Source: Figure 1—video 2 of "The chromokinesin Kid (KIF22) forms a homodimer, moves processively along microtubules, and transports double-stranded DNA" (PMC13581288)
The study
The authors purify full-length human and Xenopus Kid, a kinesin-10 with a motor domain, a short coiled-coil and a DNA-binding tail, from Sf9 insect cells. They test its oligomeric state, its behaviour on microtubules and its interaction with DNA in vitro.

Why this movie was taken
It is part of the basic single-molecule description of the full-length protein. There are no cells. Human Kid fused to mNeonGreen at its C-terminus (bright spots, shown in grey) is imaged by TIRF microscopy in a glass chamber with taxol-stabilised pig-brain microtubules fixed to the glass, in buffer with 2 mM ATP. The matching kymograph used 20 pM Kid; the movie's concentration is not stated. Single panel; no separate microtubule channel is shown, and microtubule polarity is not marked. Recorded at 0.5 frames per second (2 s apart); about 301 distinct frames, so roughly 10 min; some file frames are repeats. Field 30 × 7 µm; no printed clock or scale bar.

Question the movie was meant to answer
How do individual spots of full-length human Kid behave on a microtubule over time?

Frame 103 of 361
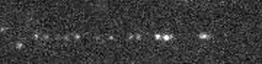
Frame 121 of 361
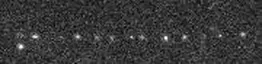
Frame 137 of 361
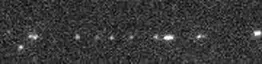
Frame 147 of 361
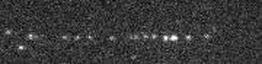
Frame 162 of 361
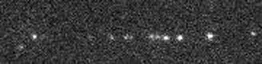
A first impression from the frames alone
Full-length Kid makes micron-scale one-way runs although earlier work described KIF22 as a monomer. Seen: one Kid can be followed for nearly 5 µm rightward (near 140 nm/s), if it is one molecule, and another for nearly 4 µm (about 0.1 µm/s) after leaving the cluster. Fixed spots beside them exclude drift along the axis. Known: with 8 nm steps, several hundred steps without release usually need two coordinated heads, and KIF22 was reported as monomeric (PMC9302971). Inference: the moving species is a dimer or small assembly, or a monomer kept on the lattice by its second binding site. Runs occur in dim as well as bright spots, so large aggregates are not obviously required.

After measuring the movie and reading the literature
Kid spots run microns along microtubules, as published
Spots of the chromosome motor Kid do travel several microns along a microtubule, nearly always in the same direction, but this is the main result of the source paper, which explains it by two Kid molecules pairing up.

Kid pushes chromosome arms away from spindle poles. It was long described as a single-headed motor that lets go after a step, so full-length human Kid travelling microns without release would matter. The first reader saw such runs and proposed a dimer, a small assembly or a tail-tethered monomer.

What does not hold comes first. The single '5 µm' run is two segments, 1.8 µm at 125 nm/s and 1.2 µm at 149 nm/s, with the path hidden behind another spot between them. The speeds match and the brightness does not differ significantly (p=0.065), so one molecule is plausible but not shown. Movement is not strictly one-way either: I found one leftward track by automatic linking and another by hand.

Directed runs do exist. Of 100 linked hKid tracks lasting at least seven frames, 11 are directed over at least 1 µm, 10 rightward and 1 leftward, and 3 reach 3 µm. Shuffled frames also yield some 1-2 µm tracks, but in mixed directions, and none of 120 reaches 3 µm. Two of the three long hits pass through the cluster or crossing tracks, so their lengths may combine molecules. The run leaving the cluster covers 2.2 µm cleanly at 106 nm/s, about 3.6 µm with kymograph ends; a second covers 2.2 µm at 72 nm/s, or 3.3 µm. The lattice does not drift in these frames.

In Xenopus Kid, 10 of 31 tracks are directed, all rightward, and 4 reach 3 µm; the shuffled control gives none of 19. The DNA and KIF1A movies show directed runs by eye only. A movie of the non-moving construct was not available.

Mechanism is untested here. Bleaching steps, titration and polarity marking cannot be done on this crowded, display-scaled movie, and moving-spot brightness spans roughly threefold, which does not separate monomer, dimer and larger assemblies. The paper supplies the evidence: a dimer in size-exclusion chromatography though mostly monomer at 10 nM, running in Xenopus Kid that needs the coiled-coil and not the tail, and co-migration in about 20% of motile two-colour particles. The authors did not resolve dimerisation on the microtubule. That favours a dimer, argues against a tail-tethered monomer, and leaves larger assemblies open for bright spots.

The nearest paper is the source itself, PMC13581288, whose title result this is and whose movie illustrates it. What remains is the measurement of individual tracks, with no new effect demonstrated. Figure images could not be opened, so the published kymographs are known only from their legends.

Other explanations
1. Monomer held by its second microtubule site in the tail: about 5%. For: that site is reported (PMC9302971 citing Shiroguchi 2003). Against: XKid lacking the tail still runs and XKid also lacking the coiled-coil does not; both are Xenopus, human deletions could not be purified.
2. Assemblies larger than a dimer: about 20%, higher for bright spots. For: a fixed bright spot gives 5706 against 1200-1500 for dim ones; moving spots give 1640-4700, so some moving spots are well above the dim fixed level; minor trimer mass. Against: the faintest runs (1640-2640) are within about twofold of dim fixed spots. This brightness range fits one, two or more fluorophores and does not decide.
3. The 5 µm track is two molecules exchanged behind the spot at x about 140: about 40%. For: hidden path. Against: speeds match (125 and 149 nm/s) and the brightness difference is not significant.
4. Drift: excluded in the reader's window.
5. Linking errors: they produce 1-2 µm tracks in shuffled data but none of 3 µm.
6. Repeated frames: removed before measurement.

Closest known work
PMC13581288 (opened, whole text): same protein, same movie, same conclusion; left as new are only measurements of individual tracks. PMC9302971 (opened, passages): states purified KIF22 is monomeric, citing Shiroguchi 2003 and Yajima 2003; no motility assay in the passages seen. Stumpff 2012: not opened (an id recalled from memory was not in the open collection); according to PMC13581288 it already reported processive full-length human Kid. Walker 2019, Ye 2018 and Pike 2018: known only as cited in PMC13581288; Ye 2018 was searched for and not found.

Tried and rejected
The first tracker pulled towards the cluster at both ends of the exit run and gave 4.1 µm at 121 nm/s; replaced by clean stretches. Fixed-spot drift from that tracker was confined to a small window, so an unwindowed test replaced it. Hand-joined tracks of 6-8 µm in both species were dropped (residuals 2-4 px, crossings). The line-integral slope test is weak because static spots fill both slopes. Linker hits of 1-2 µm in hKid are not trusted one by one, because shuffled data also give them. Bleaching steps were not attempted.

